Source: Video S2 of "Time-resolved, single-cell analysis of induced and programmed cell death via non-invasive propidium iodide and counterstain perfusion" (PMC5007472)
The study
The authors grow bacteria and yeast as monolayers in a microfluidic device, perfuse them continuously with medium containing a low dose of propidium iodide (PI), and follow the viability of single cells by time-lapse imaging.

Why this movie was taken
It applies the method to a toxin-antitoxin module, the pneumococcal zeta toxin PezT. E. coli BL21CodonPlus(DE3)-RIL carry an IPTG-inducible plasmid. Top row, three panels: C-terminally truncated toxin. Bottom row: inactivated toxin (D66T; left and middle) and antitoxin-toxin complex (right). Each panel appears to show two fields side by side; this is not stated. Grey is phase contrast; red is PI, which intact membranes exclude and which fluoresces on binding any DNA it can reach. Cells grow in LB with antibiotics and 0.1 µM PI at 37 °C; the paper gives 100 µM IPTG added after 2.6 h. E. coli were imaged every 5 min. Each panel has its own printed clock in hours, and the clocks differ between panels. Scale bars 5 µm.

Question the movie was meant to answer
How do growth, cell shape and PI staining change over time in each strain, and do cells within a colony behave alike?

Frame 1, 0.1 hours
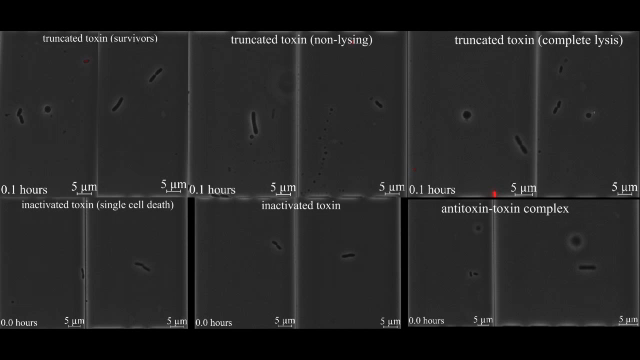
Each chamber holds one or a few founder E. coli, whose growth depends on peptidoglycan, the wall that bears turgor and must be enlarged and remodelled at every elongation and septation. From other work, PezT is a kinase that phosphorylates UDP-N-acetylglucosamine; the product accumulates and inhibits MurA, the first committed step of wall precursor synthesis. Growing cells whose wall hydrolases keep cutting without new material should then bulge or burst, often at the division site. The antitoxin PezA normally holds PezT inactive, and D66T removes a catalytic residue, so the bottom-row strains control for protein production and plasmid burden. IPTG will switch expression on, and PI will report when a membrane stops protecting the DNA.

For now the cells are probably uninduced, since the clocks read 0.0–0.1 h and IPTG is given at 2.6 h. The founders are smooth, phase-dark rods a few micrometres long, and several are constricted at midcell, as in the upper cell of the close-up, so they were dividing normally. None is clearly PI-positive, so their membranes appear intact. The one strong PI spot, at the edge of the complete-lysis chamber, is probably a dead cell or DNA-bearing debris. Toxin and control strains look alike, giving a common healthy baseline.

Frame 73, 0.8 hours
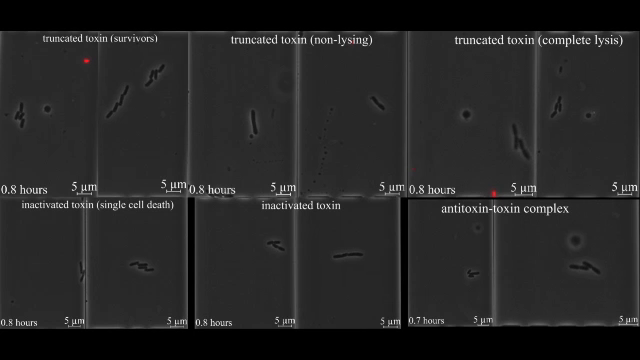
The founders are in active growth in most chambers: new wall is elongating the rods and septa are splitting them into microcolonies. In the survivors chamber, one founder nearly doubles in length before a midcell constriction shows at about 0.6 h. Two more constrictions follow by 0.7 h, and it then breaks into a zigzag chain of four short cells, about 2.2 times the starting length. Septa forming in both halves before the first has separated probably reflect overlapping division cycles in rich medium. Its neighbours, already constricted at the start, separate earlier, and their daughters slip alongside each other as they elongate. An inactivated-toxin founder lengthens by a similar factor and is now constricting, so neither strain yet shows an obvious growth defect, as expected before IPTG.

Growth is not uniform, however. In the non-lysing chamber, one long founder barely elongates while the other roughly doubles in area, probably through lag or poor health rather than toxin.

The growing cells remain PI-negative. A faint PI spot near the survivors colonies brightens abruptly at about 0.7 h, probably as a dead cell or debris exposes more DNA, but no clear cell body identifies it.

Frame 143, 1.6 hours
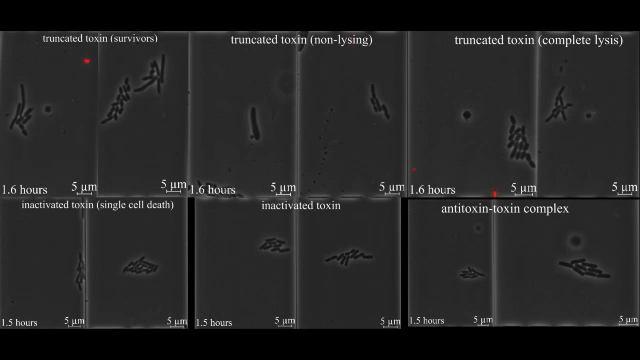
Most colonies are in exponential growth: wall synthesis and septation keep pace, so the cells remain short rods. In the complete-lysis chamber, the larger colony goes from about four cells to about a dozen in 0.8 h, a doubling time near half an hour and plausible for E. coli in LB at 37 °C; the inactivated-toxin and antitoxin-toxin colonies grow at about the same rate. Its daughters slide from end-to-end chains into side-by-side rows, probably because elongating cells push on neighbours still touching at their poles. The inactivated-toxin founder that was constricting has also become a buckled chain.

Cells already differ before IPTG. Some cells in the upper survivors colony and the smaller complete-lysis colony are clearly longer than others. In the non-lysing chamber, the slow founder finally grows, but only by about a third in length, and it thickens without dividing while its neighbour becomes a small cluster. Gain in girth without a septum suggests that its wall growth or division machinery is disturbed. Leaky toxin expression is possible, but a poor physiological state is equally plausible.

The colonies remain PI-negative; a small isolated PI spot that brightens slightly in the complete-lysis chamber lies away from them.

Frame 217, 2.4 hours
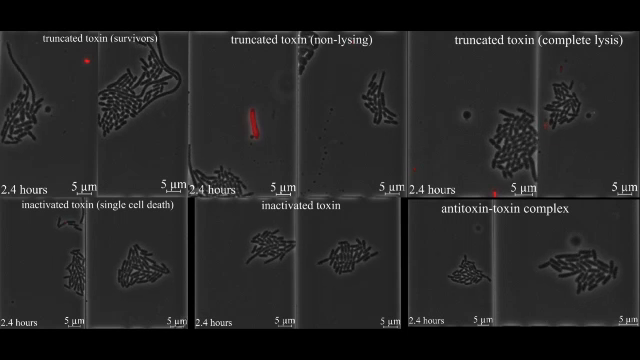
Most lineages are still enlarging and dividing their walls. The large complete-lysis colony reaches several tens of cells, and both controls expand too, so overall growth has not collapsed before the planned IPTG addition.

The slow founder in the non-lysing chamber loses its membrane barrier. Faint PI is clear by 1.9 h along most of its length at once, and by 2.4 h has risen about tenfold. Its outline persists with no burst, so the envelope leaks while the wall still holds its shape. The slow rise probably reflects limited permeability and low-dose dye accumulating on DNA. Coming before IPTG and after poor growth, this death favours pre-existing damage, though leaky toxin cannot be excluded.

At the upper edge of the other non-lysing field, a lineage that has grown into view becomes misshapen: by about 2.1 h some of its cells are roughly 1.5 times as wide as ordinary rods. They exclude PI, so their wall has lost rod shape before the membrane fails.

In the survivors colonies, some cells elongate without completing division. One filament bends into a hairpin around its short, dividing neighbours, and another forms along the non-lysing chamber wall. They remain PI-negative, so division is blocked while growth continues, possibly through an SOS response or leaky toxin.

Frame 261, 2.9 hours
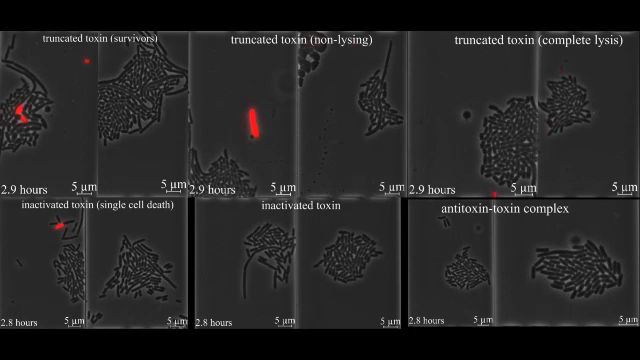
Most cells in every strain are still building wall and dividing, so little toxin effect would be visible yet even if IPTG arrived at 2.6 h; the large complete-lysis colony keeps expanding as a tight sheet of short rods.

Membrane failure remains a single-cell event. In the inactivated-toxin chamber, one cell goes from a trace of PI at 2.4 h to bright by 2.5 h while its neighbours elongate, so death here needs neither active PezT nor induction. In the left survivors colony, PI appears at 2.7 h and marks two adjacent, irregular bodies by 2.9 h. That is very soon after IPTG, so leaky toxin or prior damage is as likely as induced killing.

An inactivated-toxin cell also grows into a long curved filament, which weakens my earlier suggestion that leaky toxin causes filamentation; plasmid burden or stress could do it. By contrast, the swollen cells at the non-lysing chamber edge enlarge and round up around a widening gap. By 2.9 h the largest of them carries a faint PI signal, so its membrane begins to leak only after its wall has lost rod shape. The swelling began before planned IPTG, so leaky toxin or earlier damage could explain it.

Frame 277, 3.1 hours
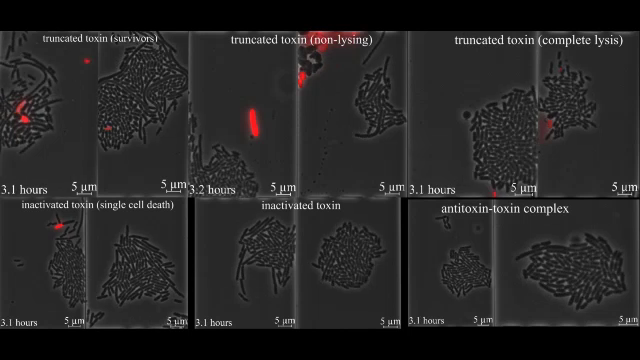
Envelope failure now takes a second form in truncated-toxin strains: besides cells that stain within their outlines, PI spreads as diffuse clouds, probably around DNA spilled by bursting cells. In the non-lysing chamber, the largest swollen cell, which was just beginning to stain, gives way to a bright cloud and a small stained remnant at 3.0–3.1 h. That is a fairly direct view of a swollen cell rupturing. Small bodies at the cluster's lower end fill with PI, while several swollen neighbours still exclude it, so deformation precedes leakage, as expected if a weakened wall yields first. At 3.1 h a similar cloud appears beside the smaller complete-lysis colony, and one cell stains in the right survivors colony. About half an hour after planned IPTG, this fits PezT action: bulging, permeabilisation and lysis start about half an hour after induction in liquid culture (PMC3062530). The swelling, however, began earlier.

Most cells still grow, and the controls show no new PI. The protruding non-lysing filament shortens as a free rod appears nearby, probably a detached piece, and the inactivated-toxin filament breaks into segments. Their division block was therefore probably temporary.

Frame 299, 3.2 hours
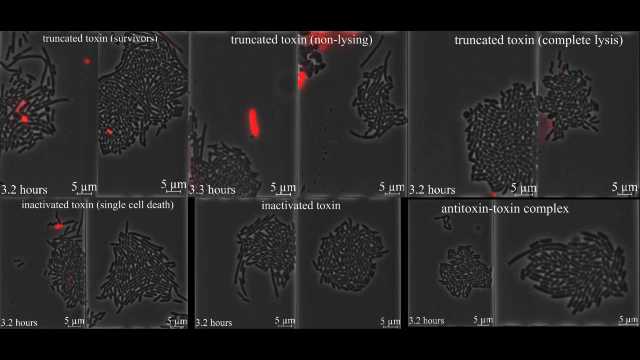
Envelope failure reaches more cells in a single five-minute imaging step, still as scattered events within growing colonies. In the left non-lysing field, a diffuse PI haze appears along the chamber edge. It spreads over dark rods rather than filling one outline, so it probably marks DNA released by a burst cell, perhaps just out of view. A faint PI streak also appears at the upper margin of the right survivors colony, probably an elongated cell beginning to leak.

The inactivated-toxin strain loses another cell: a thin, weak PI signal appears deep in the left colony while its neighbours stay unstained. This supports a background of death independent of PezT activity, so PI alone cannot identify toxin killing; the diffuse clouds, so far seen only with truncated toxin, are more suggestive.

In the left survivors colony, one stained body dims, possibly as its DNA disperses or degrades. Most colonies keep expanding, and the antitoxin-toxin cells remain PI-negative.

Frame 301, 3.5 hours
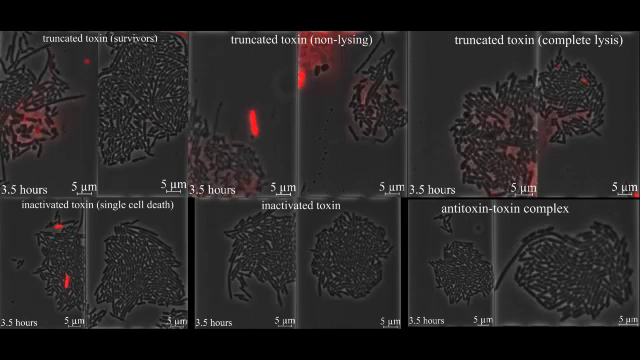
In the truncated-toxin strains, scattered deaths have become widespread lysis, about 0.9 h after planned IPTG. Tightly packed sheets open into gaps filled with diffuse PI, in the left survivors colony, both non-lysing fields and both complete-lysis colonies. Many cells have probably burst and spilled DNA, as expected if PezT starves growing walls of precursors while hydrolases keep cutting. Most of the swollen non-lysing cells disappear into a PI haze, leaving two dark, unstained bodies, which supports swelling as a step before rupture.

The fate is uneven: the right survivors colony stays mostly packed and unstained, perhaps through less toxin or slower depletion of wall precursors. The PI-filled founder keeps its rod shape, fitting the idea that wall failure requires active growth.

The controls stay cohesive. In the inactivated-toxin colony, the faintly stained cell fills brightly within its outline, with no cloud and undisturbed neighbours. This strengthens the link between clouds and active PezT.

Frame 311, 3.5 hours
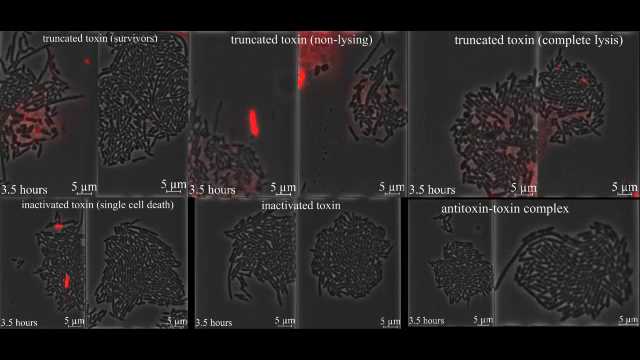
No cell visibly changes state over this interval. Every clock still reads 3.5 h, and the rods, gaps and PI signals keep their places, so this is probably the same five-minute imaging step held on screen. The stillness therefore does not show that lysis has paused or that the remaining cells are resistant.

The held view does clarify one point. In the lysing truncated-toxin colonies, PI haze lies mostly between dark rods that are not themselves filled with dye. These rods probably still have intact membranes and sit among DNA spilled by burst neighbours; PI bound to extracellular nucleic acid around living cells is known from E. coli biofilms (PMC6482146). Counting brightly stained cells would underestimate deaths, because a burst cell may leave no filled outline to count. Unstained rods are not necessarily healthy either, since PI cannot reveal a wall that is weakening before the membrane fails. The panel label "non-lysing" probably refers to the slow founder, which filled with PI before planned IPTG and kept its shape, because the colonies around it do open into haze-filled gaps.

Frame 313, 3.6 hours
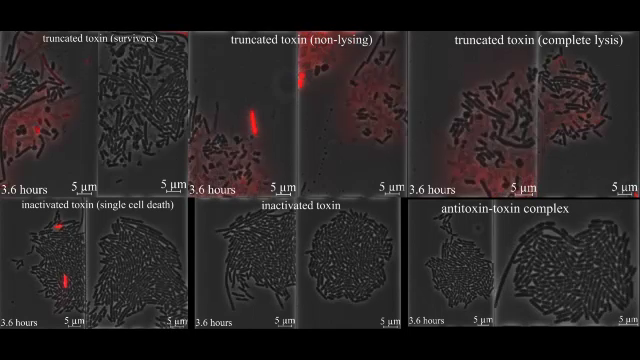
Lysis becomes a near-collective collapse in the truncated-toxin strains: within about one imaging step, many cells vanish from sheets that were still fairly dense, and a broad PI haze, probably around spilled DNA, replaces them. The right non-lysing colony is reduced to scattered rods and a few rounded bodies, and the large complete-lysis colony loses about half of its area, mostly in its lower part. About an hour after planned IPTG, such synchrony suggests that many cells cross a shared threshold of wall weakness, probably as precursor pools run down.

Wall failure also shows in the shape of the remaining cells. In the complete-lysis and right survivors fields, several unstained rods carry a round bulge along their length or at one end, and others have rounded up. Midcell bulges and bloated shapes are the known PezT phenotype (PMC3062530). Some remaining cells are long or curved filaments, so they may still enlarge their walls, or may simply fail later. The right survivors colony, which I had called mostly packed, now opens into gaps with almost no PI haze. Its cells were probably lost too, with their DNA either dispersed or not yet stained, so PI underreports lysis here.

The controls stay dense and cohesive. Their two bright cells keep rod-like outlines, consistent with mass lysis requiring active, unrestrained PezT.

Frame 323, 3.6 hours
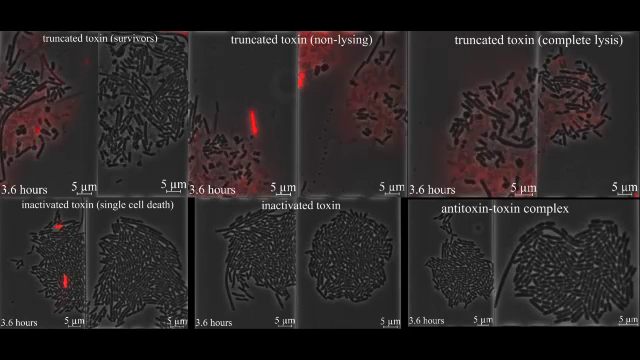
The cells show no clear further growth, rupture or PI uptake here: surviving rods, gaps and stained bodies keep their places in every strain, and the clocks stay at 3.6 h. This is probably one imaging step held on screen, so it does not show that killing has paused.

The held view does show how unevenly neighbouring cells fare. In the right non-lysing field, two swollen, phase-dark bodies still exclude PI right beside a dense haze and strongly stained remains. Their membranes therefore probably still hold, even though their shape suggests a damaged wall. Scattered rods within the other haze are also unstained, so contact with spilled cell contents has not itself made them permeable. They may contain less active toxin, or have grown too little for wall failure; PI cannot distinguish these, or show whether they can still divide. The controls remain densely packed, with bright staining confined to the same two inactivated-toxin cells and only a trace of PI near one of them.

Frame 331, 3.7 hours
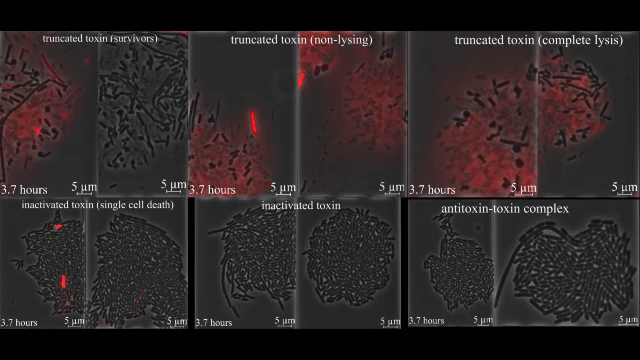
Wall failure sweeps through most of the remaining truncated-toxin cells in one imaging step. Dozens of dark rods disappear from the large complete-lysis colony, including a long curved filament, and the right non-lysing field loses most of its rods. Their sparing at 3.6 h was therefore delay, not resistance: unstained filaments were probably still viable-looking cells close to rupture. The PI haze brightens and shows pale, cell-sized patches, so some burst cells probably remain as emptied ghosts that have lost their dense cytoplasm but retain DNA.

Death without bursting occurs in the same strain. In the left survivors field, one elongated cell at the colony's margin carries PI that began faintly at 3.5 h and strengthens steadily within an intact outline while neighbours burst, so its membrane leaks while its wall still holds. A rounded, swollen cell in the large complete-lysis colony and scattered rods remain dark, so time to failure varies even between neighbours. The right survivors colony thins further with little haze, again losing cells that PI barely reports.

In the inactivated-toxin strain, the trace of PI near the bright cell strengthens and an elongated cell in the right colony becomes faintly stained. Some deaths still occur without PezT activity, but the sheets stay cohesive.

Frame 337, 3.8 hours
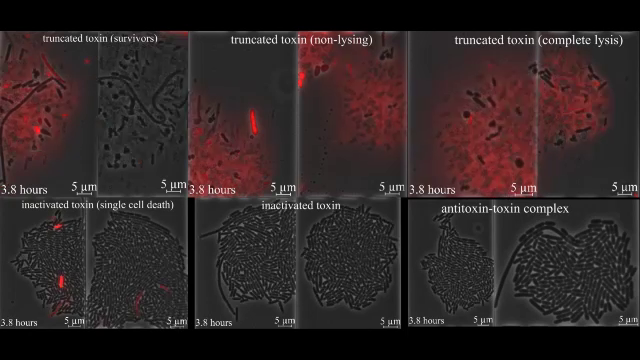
Wall failure now reaches the smaller complete-lysis colony, which had lagged behind its neighbour. The dense band of rods and filaments along its margin mostly disappears in one imaging step, and PI haze fills much of the space, probably on DNA in ghosts and spilled debris. In the larger colony, a long rod with a dark bulge against its side also vanishes, as expected if a local weak point in the wall gives way under turgor. The non-lysing colonies lose more rods too.

A few cells outlast this wave. A rounded cell, a crooked cell and a small group of rods still exclude PI in the larger colony, and long filaments persist in both survivors fields while most short cells around the one at right are lost. Fewer active septa might spare filaments, but others have already lysed, so length alone is not protective.

Another inactivated-toxin cell shows faint PI within an elongated outline, while the antitoxin-toxin colonies stay intact and unstained.

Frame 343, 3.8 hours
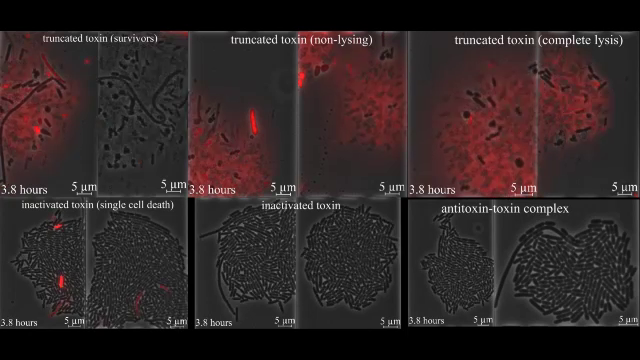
No cell visibly grows, bursts or takes up PI over this interval. Surviving rods, filaments and stained bodies keep their places in every strain and the clocks stay at 3.8 h, so this is probably one imaging step held on screen and says nothing about whether killing has slowed.

The held view lets two kinds of swollen cell be compared. The two rounded bodies in the right non-lysing field, which I described as excluding PI at 3.6 h, now carry a moderate signal inside intact, still phase-dark outlines. It is about as strong as the haze beside them, so haze lying over the cells could account for much of it, and a leak is possible but not shown. The large rounded cell in the complete-lysis colony, by contrast, stays dark although the haze around it is dense, so its membrane probably still holds. A swollen shape therefore marks a damaged wall without telling when the membrane will give way. Both cases leave enough wall to hold the cell together for now.

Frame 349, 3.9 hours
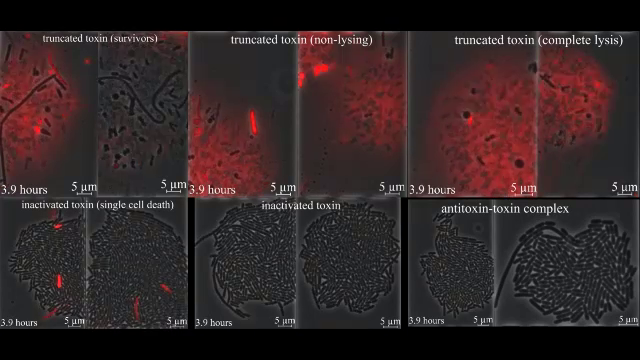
Most of the last dense rods in the complete-lysis colonies now fail within one imaging step. The larger colony loses its remaining small cluster of rods, and the smaller one loses most of those along its outer margin, so these cells too were delayed rather than resistant. One large rounded cell, a smaller rounded one and a few short rods still exclude PI in the larger colony. The rounded cells have probably lost much of their rod-shaping wall, yet their membranes still hold. Another round body there has not changed or moved since the start and is probably not a cell.

The two swollen non-lysing cells go from moderate to intense PI, rising more than threefold in one step and far above the haze around them. This shows leakage into the cells themselves rather than overlying haze, with much of their DNA still retained inside intact outlines: swollen cells can die without bursting. The long survivors filaments stay dark and largely intact while a few short neighbours disappear, perhaps because they have less toxin or fewer active septa.

In the inactivated-toxin colony at right, two faintly stained, elongated cells brighten strongly without bursting, so slow membrane failure again occurs without active PezT. The antitoxin-toxin colonies remain cohesive and unstained.

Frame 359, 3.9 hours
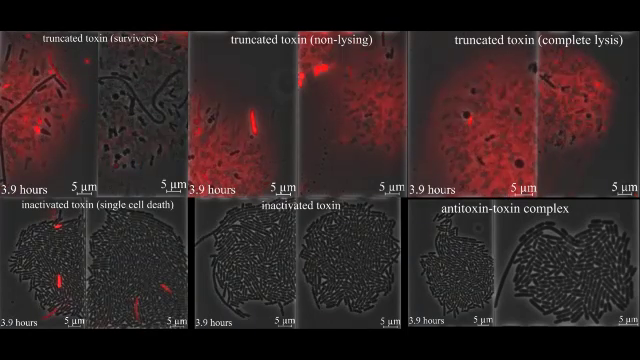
No cell visibly grows, bursts or takes up PI over this interval. The remaining rods, rounded cells and filaments keep their places and the clocks stay at 3.9 h, so this is probably one imaging step held on screen, and it cannot show that the survivors have stabilised.

The held view does help with reading the long survivors filaments. In the right antitoxin-toxin colony, a similarly long, smooth filament curves around the margin, unstained and among densely packed short rods. Filaments therefore form in all three strains, including the one whose PezT should be held inactive by PezA, so blocked division probably reflects a shared stress or plasmid burden rather than a specific toxin response. What sets the survivors filaments apart is that they persist while most neighbours have lysed. Their dark, unstained bodies suggest intact membranes, but only later growth or division would show that they are truly viable.

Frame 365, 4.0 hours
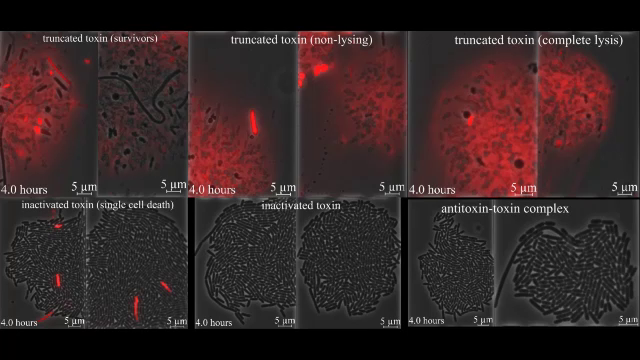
Wall failure now reaches one of the long filaments that had outlasted its neighbours. In the left survivors field, the filament crossing the colony loses its dense cytoplasm in one imaging step, leaving a faint, thin trace and no strong PI filling, so it probably burst and emptied as a ghost. The stretch along the chamber wall stays dark, perhaps because a septum had already isolated it or it was a separate cell. Close by, the elongated cell that has been filling with PI since 3.5 h is now intensely stained and still whole, so neighbours in one colony die by bursting and by leaking. Filamentation therefore delayed lysis here rather than preventing it.

The curved filament in the right survivors field stays dark, although more short cells around it are lost and PI haze rises, so this colony's DNA release is now less hidden than before.

In complete lysis, the last rod cluster at the smaller colony's upper margin and a short rod in the larger one vanish, while the large rounded cell still excludes PI. The controls remain cohesive and expand slightly at their margins, so wall synthesis continues without active, unrestrained PezT.

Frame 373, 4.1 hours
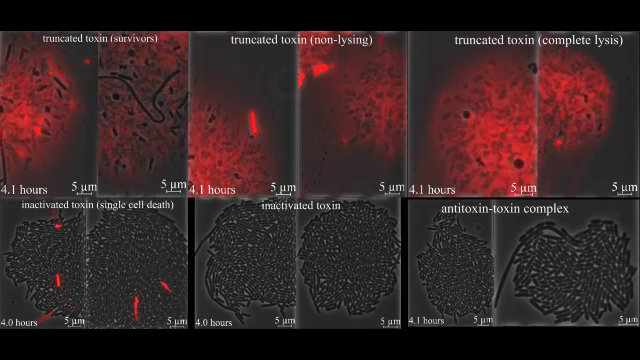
Wall failure continues in the truncated-toxin strains, now among the few cells that outlasted the main wave. In the right survivors field, a tight group of short cells shrinks to about one, and a dark irregular body below it disappears. The long curved filament and several rounded cells stay dark, so their membranes probably still exclude PI.

In the left survivors field, the emptied filament's trace fades as PI haze brightens around its former path and at the upper end of the dark stretch along the chamber wall. This probably reflects PI reaching its released DNA with a delay, which fits bursting better than slow leakage.

In the larger complete-lysis colony, a bright PI body largely fades into the haze, probably because its DNA dispersed or it detached, while the large rounded cell stays unstained. The round object next to the fading body has been there unchanged since the start, so it says nothing about survival. A spot at the smaller colony's margin brightens.

The antitoxin-toxin colonies remain cohesive and unstained, although only the left one still shows new images; the inactivated-toxin clocks have not advanced, so those panels add nothing.

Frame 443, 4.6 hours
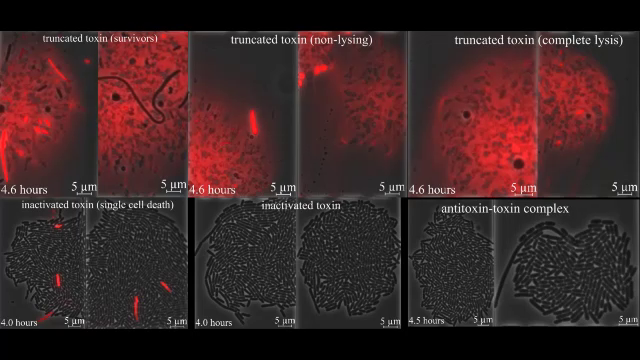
The long filament in the right survivors field keeps its dense, unstained cytoplasm while PI haze rises steadily around it and several short neighbours disappear, including an angled pair beside its bend. Its membrane therefore probably still excludes PI two hours after planned IPTG, but it neither lengthens nor divides, so stalled wall growth may be what spares it. Few cells remained to burst while the field's PI rose more than threefold, so the haze probably comes largely from slow dye binding to DNA held in ghosts.

The other filament's remnant along the left chamber wall does fail. PI first strengthens at the end next to the stretch that emptied, and by 4.5 h it fills the whole long outline, indicating leakage that spreads along the cell without an obvious burst. In the larger complete-lysis colony, a small clump of dark cells at its upper margin holds until 4.4 h and then loses its density by 4.5 h. A few rounded cells in both survivors fields and one large one in complete lysis remain dark.

The left antitoxin-toxin colony keeps expanding unstained to 4.5 h, fitting continued wall synthesis when PezA restrains PezT; the right field shows no new images, so it is no evidence of arrest.

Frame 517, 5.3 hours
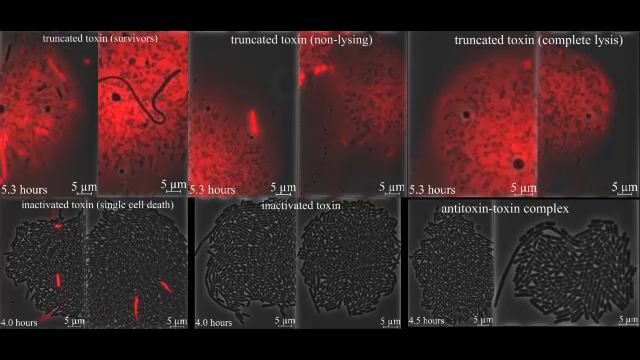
Lysis has mostly run its course, and what now changes is largely the DNA of the dead. In the right survivors field, PI haze keeps rising by about a third although few dense cells disappear, which supports slow dye binding to DNA held in ghosts. In the left survivors field it stays nearly level, and in the non-lysing and complete-lysis fields it falls by only a few percent, probably as DNA degrades or washes out, though photobleaching could contribute. PI brightness is therefore a poor clock for death here.

The long filament stays dark, with its bend and free end in place. Its membrane has probably held for about 2.7 h since planned IPTG, but without visible elongation or division it looks arrested rather than recovered. Late failures continue around it: a small rounded cell inside its bend fades by 4.8 h, and at 5.3 h a short neighbour disappears and a second curved filament at the field's margin loses its dense interior, leaving a thin outline. Larger rounded cells and a few short rods in the survivors fields still exclude PI.

A PI spot grows from 4.7 h at the larger complete-lysis colony's upper margin, close to where the last dark clump had just lost its density, so it is probably that clump's newly exposed DNA. The control clocks do not advance.

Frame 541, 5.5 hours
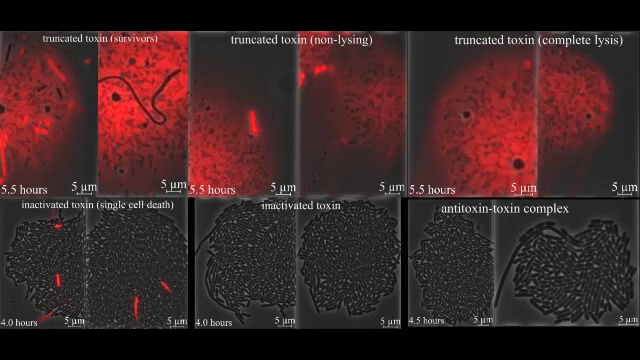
The surviving truncated-toxin cells are close to stasis, with no growth and hardly any further failure. The clocks advance by about 0.2 h here, so this is not a held view. At the roughly half-hour doubling time seen before induction, a growing cell would lengthen by about 30%, yet the long survivors filament, some 50 µm of which is in view, keeps its width, bend and free end in place. This strengthens the case for arrest, although its other end lies out of view. Such arrest may protect it, since a cell that stops enlarging probably cuts its wall less. The outline of the margin filament that had just emptied disappears, completing the last clear failure. The large rounded cells in the right survivors and complete-lysis fields do not swell further, so enough wall probably remains to withstand turgor, and a few short rods in the left survivors field also stay dark.

PI haze changes little: it drifts down by about 2% or less in the left survivors, non-lysing and complete-lysis fields and still rises slightly around the filament, so release and binding of DNA have nearly levelled off. PI-filled rods keep their outlines. The control clocks do not advance.

